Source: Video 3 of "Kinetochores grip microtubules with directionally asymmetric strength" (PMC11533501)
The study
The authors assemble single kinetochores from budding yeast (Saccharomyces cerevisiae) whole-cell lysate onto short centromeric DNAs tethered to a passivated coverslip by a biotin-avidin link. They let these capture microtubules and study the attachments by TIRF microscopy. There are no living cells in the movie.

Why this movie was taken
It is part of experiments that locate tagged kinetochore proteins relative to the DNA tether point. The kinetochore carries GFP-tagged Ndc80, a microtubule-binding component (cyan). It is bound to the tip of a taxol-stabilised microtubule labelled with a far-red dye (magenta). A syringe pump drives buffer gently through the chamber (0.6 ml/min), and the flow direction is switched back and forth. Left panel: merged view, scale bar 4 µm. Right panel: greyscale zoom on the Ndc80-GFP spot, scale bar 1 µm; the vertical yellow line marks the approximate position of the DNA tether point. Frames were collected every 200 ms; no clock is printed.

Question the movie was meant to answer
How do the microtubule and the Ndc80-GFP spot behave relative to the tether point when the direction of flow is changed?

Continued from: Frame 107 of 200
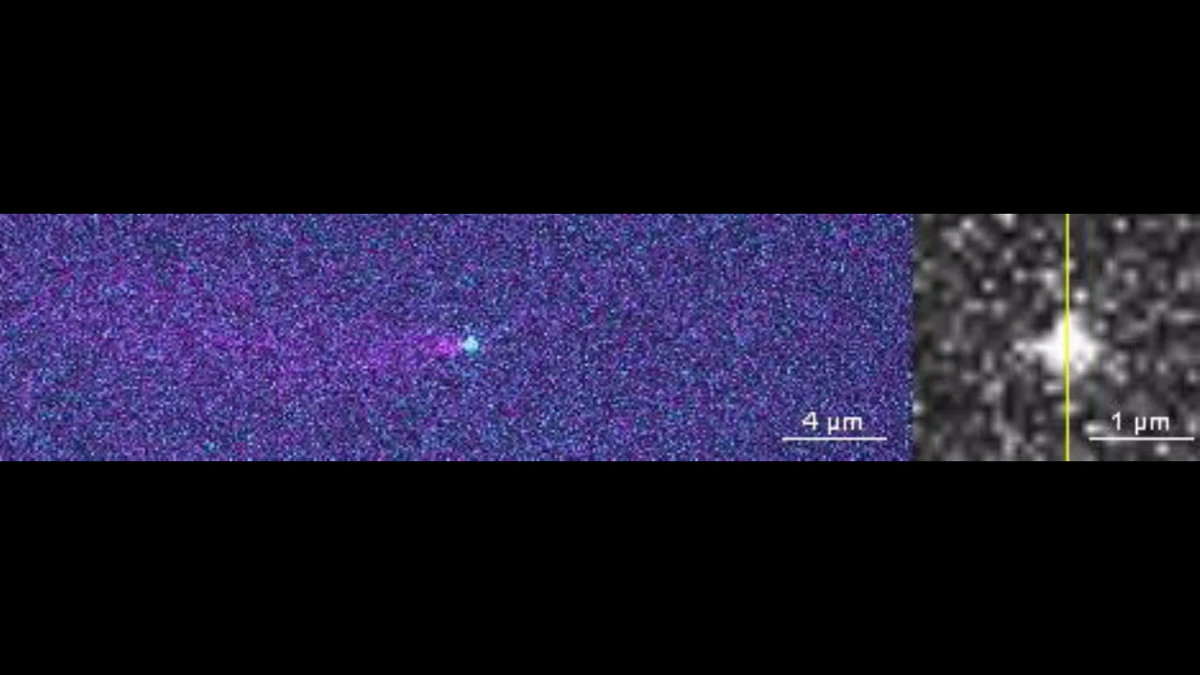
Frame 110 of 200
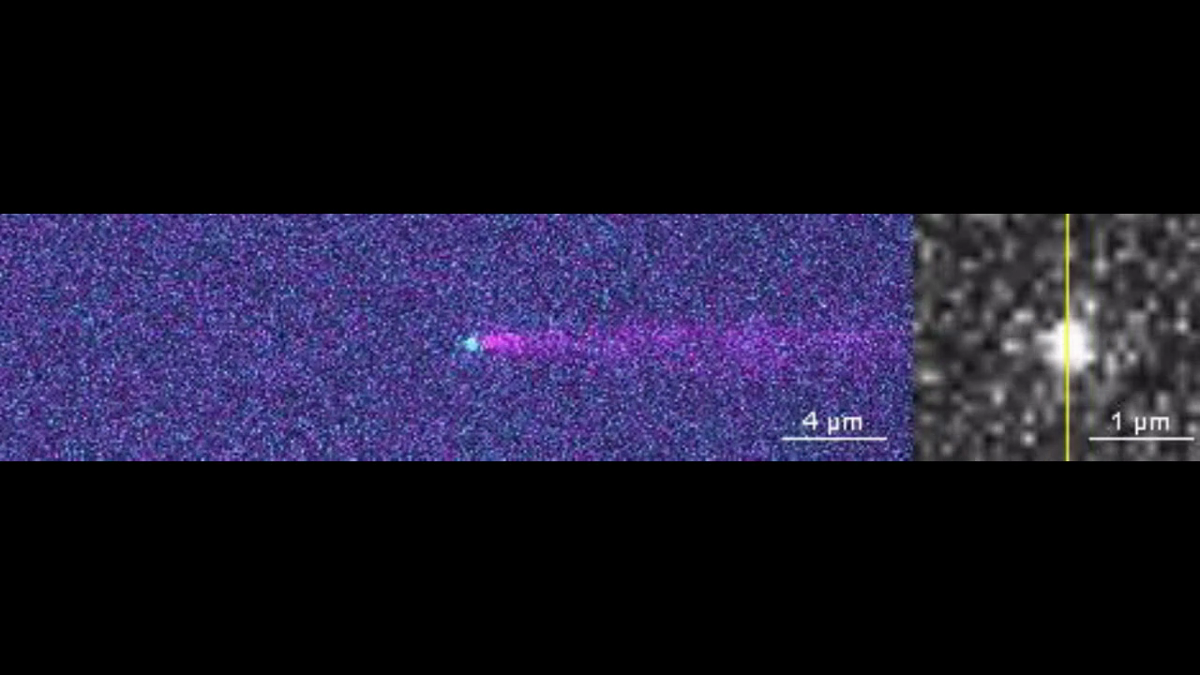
The kinetochore comes through a third flow reversal with its microtubule still attached by the tip. In the first 0.2 s the filament almost disappears beside Ndc80-GFP. A short, tilted stub then appears on the opposite side, and 0.2 s later a bright stub of about 2 µm leads into a haze that widens toward the field edge. The microtubule has most likely swung up through the dark solution above the TIRF layer and over its anchor, as in the first reversal. Loss and recapture would be unlikely to fit within 0.6 s. The widening haze suggests that the free end is still fluctuating, while drag has begun to settle the attached end.

Ndc80-GFP stays bright while the filament is out of view, so the DNA tether keeps the kinetochore near the glass as the microtubule pivots. The spot goes from centred to roughly 0.07 µm on the new downstream side, then falls back to about 0.03 µm. The direction fits a shift under load, but the size is within the jitter.

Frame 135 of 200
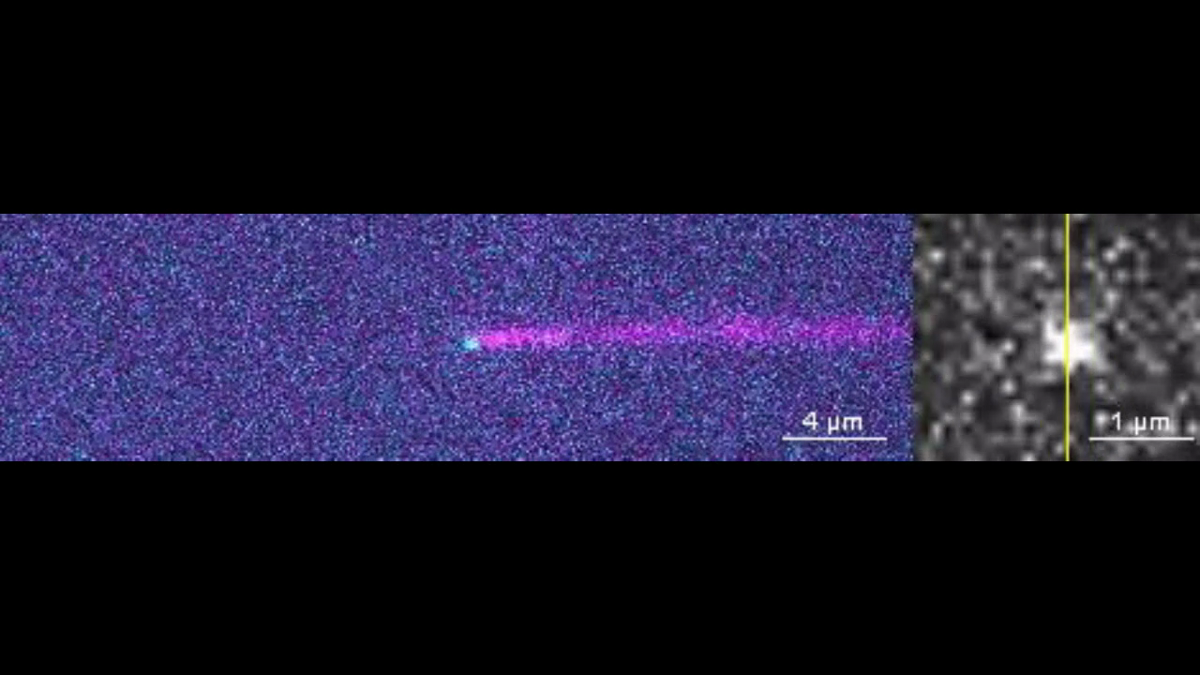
The kinetochore is again under steady drag in the reversed direction, and over these 5 s its microtubule goes from fluctuating to nearly taut. Within 0.8 s the haze beyond the stub resolves into a filament reaching the field edge, about 17 µm away. A gentle sideways bow persists until about 2.6 s, then flattens by 3.4 s; a slight slant beside the kinetochore in the last frame is probably thermal bending. The dim gaps near 4 and 9 µm recur where they lay after the first reversal, which strengthens the case that the same filament survived all three swings without detectable sliding. From about 4 s a further GFP particle marks the lattice about 3 µm from the anchor; it is probably Ndc80-bearing material from the lysate.

Ndc80-GFP stays at the filament tip, averaging nearly 0.04 µm downstream of the tether line, close to its position the last time flow ran this way. In the opposite flow it averaged about 0.08–0.1 µm to the other side. That repeat supports a reversible shift of roughly 0.11–0.13 µm between directions, several times the frame-to-frame scatter. It probably combines DNA tether slack with the kinetochore linkage, and the line is slightly off-centre.

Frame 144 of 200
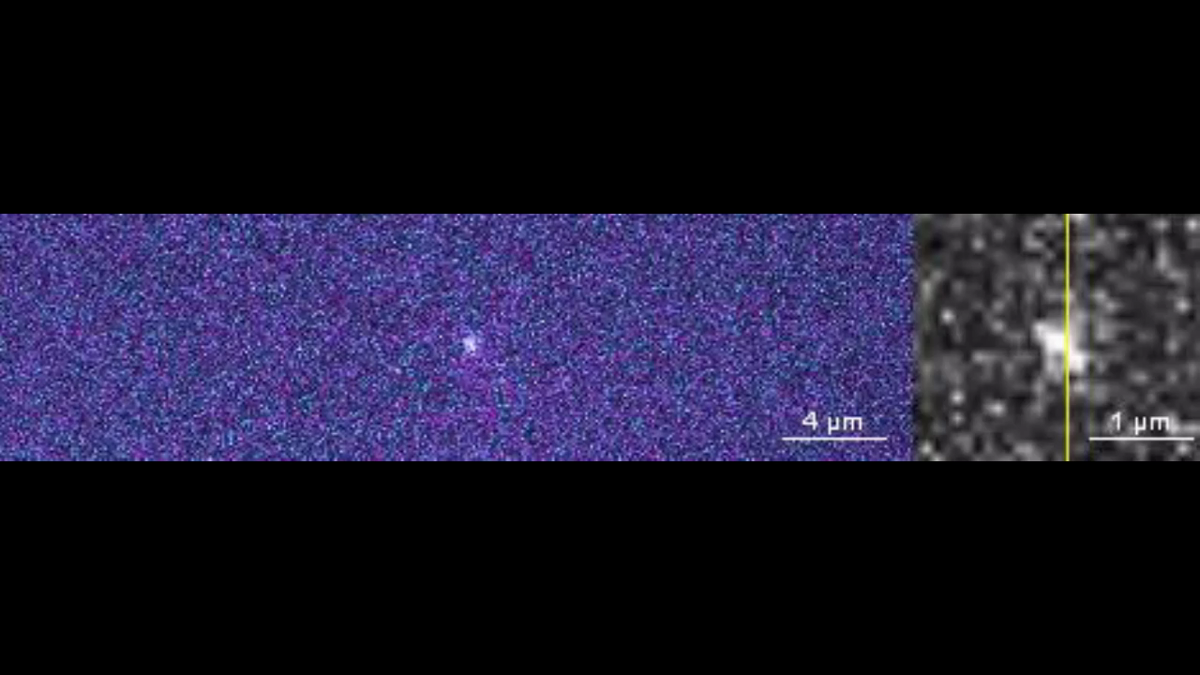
The kinetochore loses its pull for a fourth time, and its microtubule swings almost entirely out of the TIRF layer. The filament stays long and nearly straight for about 0.8 s, bows and blurs by 1.2 s, and shrinks to a faint 1-2 µm stub by 1.6 s. At 1.8 s only a weak haze remains, off to one side of the anchor. This repeats the order seen before earlier reversals, so flow has probably dropped or begun to turn. Detachment would also remove the filament from view, but far-red tubulin signal seems to overlap Ndc80-GFP in the last frame, which would fit a tip still held there while the rest points up into solution. The filament's reappearance at the anchor would settle it.

Ndc80-GFP moves from about 0.04 µm on the old downstream side to an average of 0.03 µm on the other side as tension falls, with one frame near 0.07 µm. This is again about midway between its two loaded positions, so a relaxing linkage explains it well. An early pull from the new flow is possible but not needed.

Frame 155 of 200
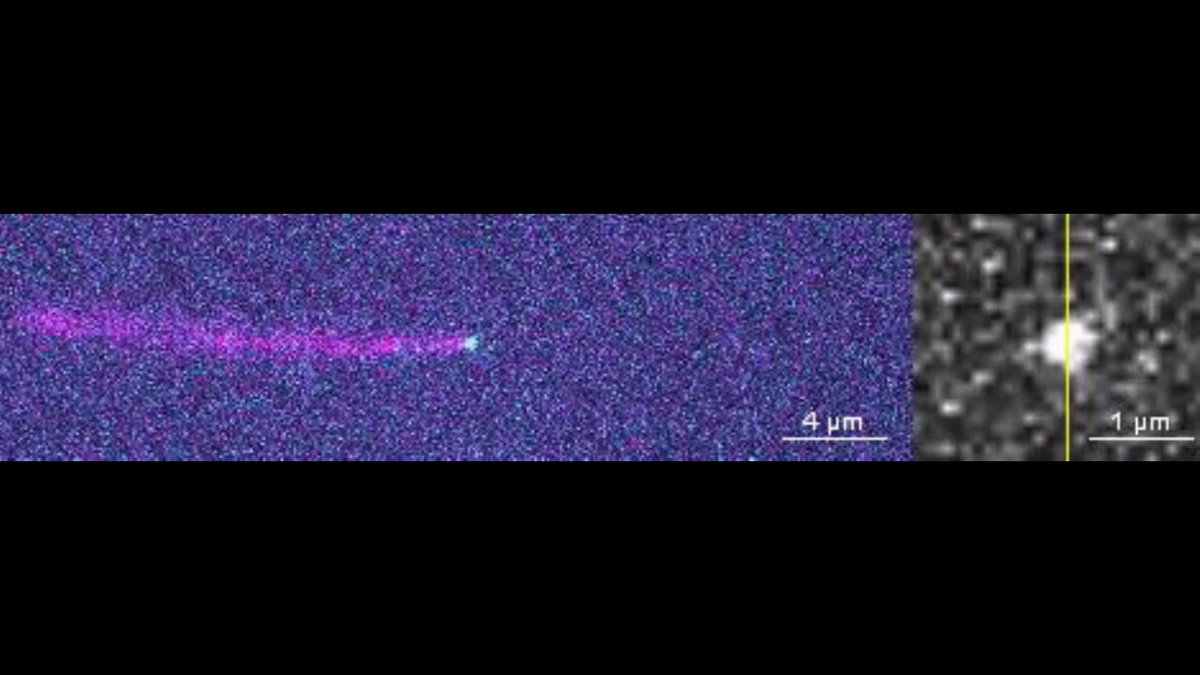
The kinetochore has come through a fourth reversal with its microtubule still attached, which settles the detachment question left open at the previous frame. Within 0.4 s a fan of tubulin signal spreads from Ndc80-GFP toward the original downstream side, slanting past the side of the anchor. By 0.8 s the filament again spans about 17 µm, too fast for regrowth and matching its earlier length. The free end then crosses from one side of the flow line to the other, and the bow changes shape, while the attached tip stays fixed. Drag is therefore re-establishing tension, but the filament is still bending thermally and is not yet fully taut. At 1 s its far end is sharper than the middle, so settling does not always proceed from the anchor outward.

Ndc80-GFP dims briefly and recovers. For 0.4 s it sits about 0.07 µm downstream of the tether line, then for about 1.4 s it stays on or close to it, well short of the 0.08–0.1 µm reached earlier in this flow. So many consecutive frames near the line are unlikely to be jitter. With the filament blurred and wavering throughout, incomplete tension is the more likely reason, which would fit a linkage whose extension depends on load.

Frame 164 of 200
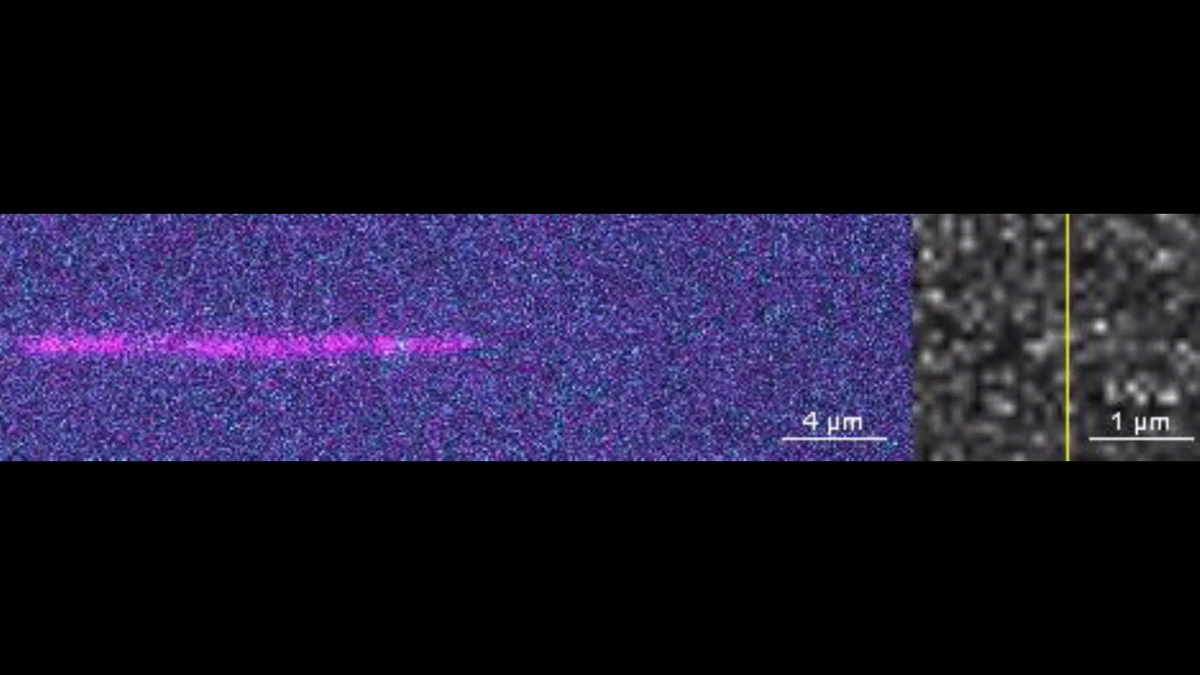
The kinetochore's Ndc80-GFP signal disappears within 0.2 s, yet its microtubule stays held at the same point under rising tension. From 0.4 to 1.6 s the filament still bends and its free end wavers; by 1.8 s it is straight along the flow and about 17 µm long, its tip where Ndc80-GFP had been. Had the grip or DNA tether failed before this exposure, drag should have swept the filament away. The likeliest explanation is therefore GFP bleaching or blinking, with unseen Ndc80 still bearing load. A one-step loss would suggest only one or very few GFPs were still emitting, though a single frame cannot show whether the signal returns. The pale patch about 3 µm along the filament is a separate GFP particle on the lattice. It lay at almost the same distance before the fourth reversal, so it is not Ndc80 that slid away, and it ties this filament to the one seen then.

Before vanishing, Ndc80-GFP moves from centred to 0.02–0.07 µm downstream of the tether line as the filament straightens. That modestly revives the load-directed shift.

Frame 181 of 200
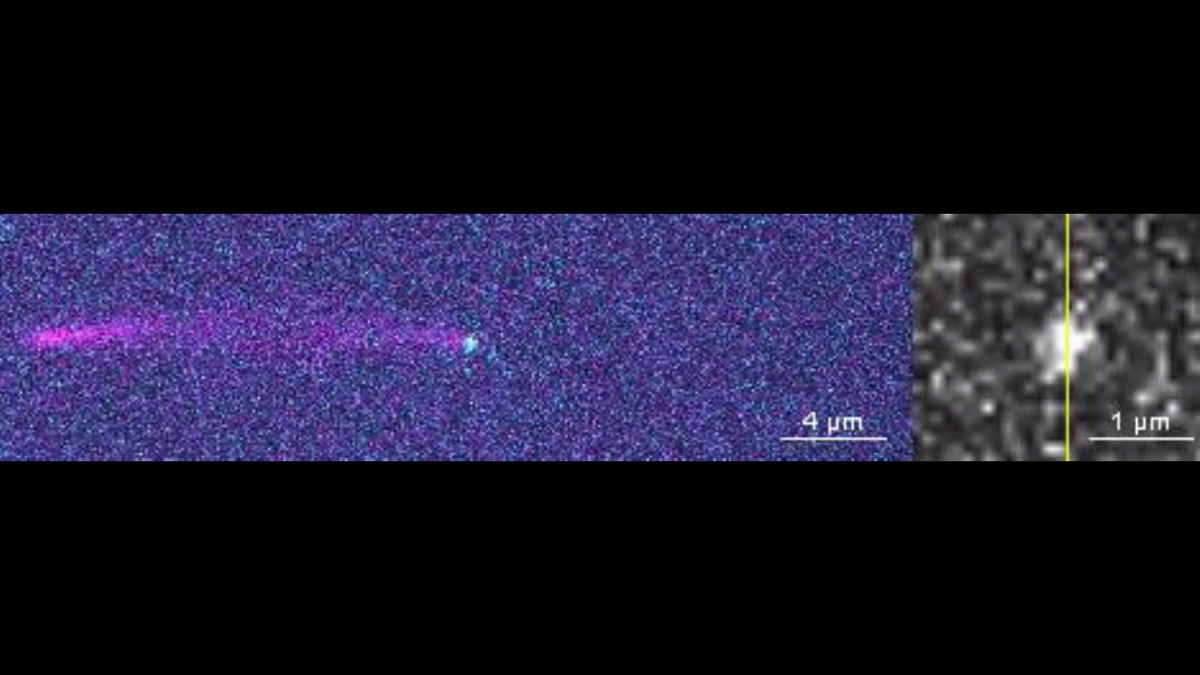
The kinetochore still holds the microtubule tip, and Ndc80-GFP is visible there again within 0.2 s of vanishing, so the disappearance was not permanent bleaching or loss of Ndc80. The signal nearly vanishes again for one frame at 1.6 s and dips at 1.0, 1.4 and 2.2 s, while the tip stays in place each time. This fits blinking by a few GFPs. The spot is also dimmer on average than early in the movie, as expected if others have bleached, although brief changes in height or excitation could contribute.

For about 2.8 s the filament stays about 17 µm long and nearly straight, and the bulk of Ndc80-GFP sits roughly 0.07–0.08 µm downstream of the tether line. By 3.4 s the filament bows, its middle fades while its far end stays bright, and Ndc80-GFP shifts back almost onto the line. The middle has probably arched out of the TIRF layer as tension fell, perhaps before another reversal. The sustained offset under load strengthens the case for a load-directed shift that recent frames had left weak: Ndc80-GFP moved out only once the filament was taut. The full relaxation rests on one frame, and no reversal is visible yet.

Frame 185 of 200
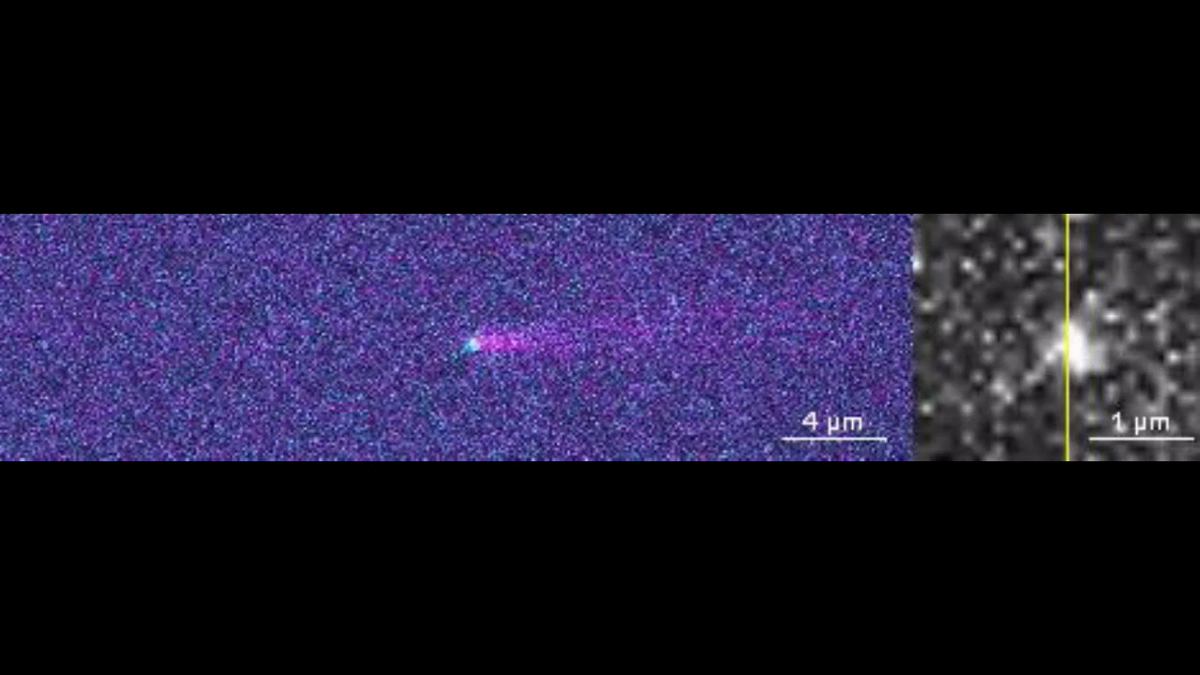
The kinetochore carries its microtubule through a fifth visible flow reversal, all within 0.8 s, and keeps hold of the tip. At 0.2 s the middle of the filament bows further sideways while both ends stay nearly in place. Slack alone could allow this, but the returning flow may also be pushing the filament toward its anchor and buckling it. The distal part then dissolves into haze, leaving at 0.6 s only a short stub steeply slanted from Ndc80-GFP; one frame later a bright stub of about 3-4 µm points the opposite way. The slant suggests a swing partly around the side of the anchor as well as up out of the TIRF layer, on the same flexible joint.

Ndc80-GFP dims at 0.2 s, partly recovers, and ends roughly 0.07 µm on the newly downstream side. The direction fits a load-directed shift, but the spot had already reached about 0.09 µm at 0.4 s, before the filament visibly flipped, and fell back to about 0.02 µm in between. Early flow reversal and jitter therefore cannot be separated in these few frames.

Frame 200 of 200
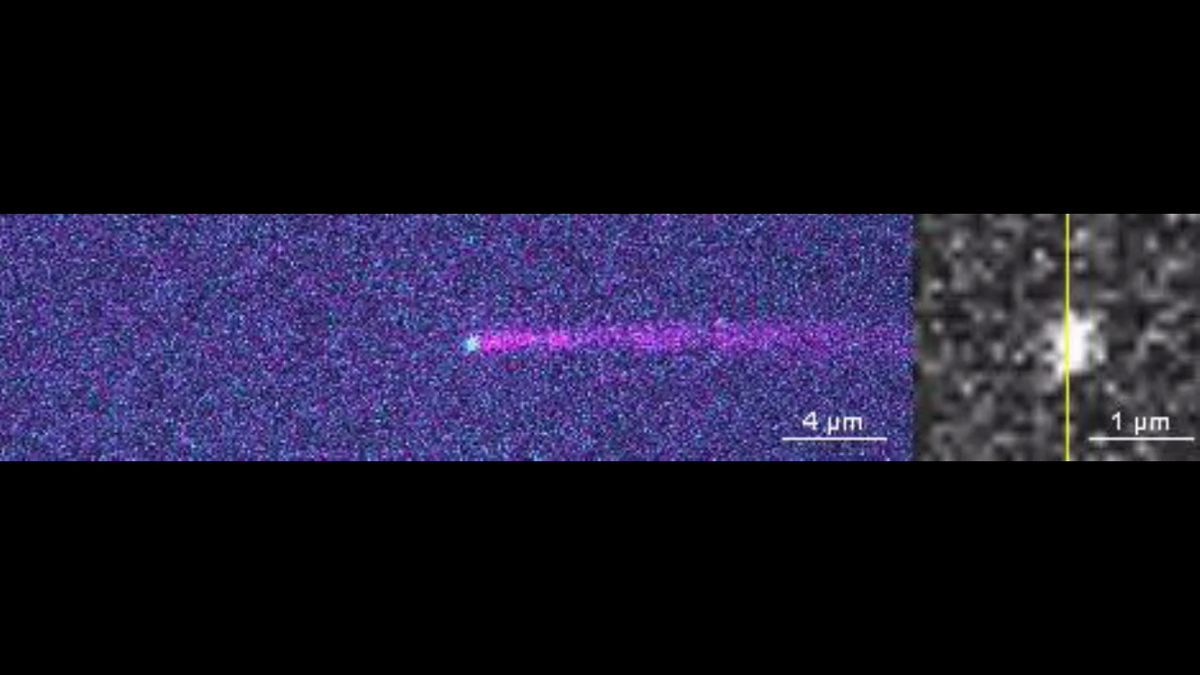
The kinetochore ends the movie under drag in the reversed direction, still holding its microtubule by the same tip. Within 0.4 s the haze beyond the stub becomes a gently bowed filament reaching the field edge, about 17 µm away. It is nearly straight by 1 s, tilts slightly around 2 s and straightens again, as expected for a taut filament still jostled thermally. The dim gaps near 4 and 9 µm from Ndc80-GFP reappear at the distances seen in both earlier intervals of this flow, so one microtubule has almost certainly survived all five visible reversals without detectable sliding.

Ndc80-GFP dims twice and recovers, so Ndc80 is still present. Over the whole movie, however, the average signal has fallen by roughly half, probably because some GFPs have bleached. The spot averages nearly 0.05 µm downstream of the tether line. Against the 0.07–0.1 µm offset in the opposite flow, the movie supports a reversible shift of roughly 0.11–0.13 µm, about five times the frame-to-frame scatter, or about 0.06 µm each side of the true tether point. It cannot separate Ndc80's distance from the DNA from tether slack.

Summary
A yeast kinetochore tethered by its centromeric DNA holds one end of a taxol-stabilised microtubule through a load-bearing chain that includes Ndc80-GFP. Buffer drag accumulates along the filament, pulls it taut and loads the kinetochore. From about 1 s a filament some 17 µm long trails to one side. Drag apparently falls near 6 s, and the microtubule bows, leaves the TIRF layer and reappears on the opposite side by 6.8 s. Further reversals follow at about 15, 21.6, 29 and 36.8 s. Each time the filament pivots at Ndc80-GFP, passing over or around the anchor, then straightens; the movie ends at 39.8 s with it still attached. Its rapid return, with the same length and the same pattern of dim gaps, argues against depolymerisation, recapture or sliding. Ndc80-GFP vanishes for single frames at 32.6 and 34.2 s but returns within 0.2 s while the filament stays held, so the attachment persists through five visible reversals.

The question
When flow reverses, the microtubule swings to the new downstream side while Ndc80-GFP stays at the tether point and at the filament tip (frames 31-35, 70-86, 107-110, 144-155 and 181-185). Ndc80-GFP also makes a small, repeated shift with the load. It averages about 0.10, 0.08 and 0.07 µm downstream of the line when the filament is taut in the original direction (frames 8-29, 86-103, 165-180), and 0.03, 0.04 and 0.05 µm downstream in the other (frames 37-64, 111-140, 186-200). Successive intervals differ by roughly 0.11-0.13 µm, about five times the single-frame scatter, so Ndc80-GFP lies about 0.06 µm from the true tether point on either side; the drawn line is slightly off that midpoint. When the filament is slack, as at frames 66-70 and 141-144, the spot lies near the midpoint. In related work the same method put Ndc80-GFP on average 37 nm, and a dye on the centromeric DNA 16 nm, from the tether point [PMC12833015]. One kinetochore cannot show whether its larger value is typical, and without a DNA marker here DNA slack cannot be separated from kinetochore length.

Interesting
1. The kinetochore-tether linkage pivots through about 180° without visible resistance, once sweeping the filament through a right angle to the flow near the glass. A flexible joint is very likely; whether it lies in the DNA, the inner kinetochore or the hinge known in Ndc80's rod [PMC9993044] is unknown. Changing DNA length, stiffening the hinge or tagging several subunits could locate it.

2. Ndc80-GFP blinks off and recovers while the filament stays held, and its average signal falls by about half over 40 s. Progressive bleaching down to a few blinking fluorophores is likely; height changes are possible. Photobleaching-step counts, a steadier dye and a second tagged subunit would distinguish them.

3. The lattice carries its own markers. Dim gaps near 4 and 9 µm recur in both flow directions, and a separate GFP particle sits about 3 µm from the anchor before and after the fourth reversal (frames 130-142 and 155-169); others ride at about 7 and 16 µm. Within about 0.2 µm nothing slides through the kinetochore's grip. The particles are probably Ndc80-bearing material from the lysate, but their identity is a guess. Related assays find that these kinetochores prefer to capture plus ends [PMC12833015]; a polarity-marked microtubule would show whether that is the end held here.

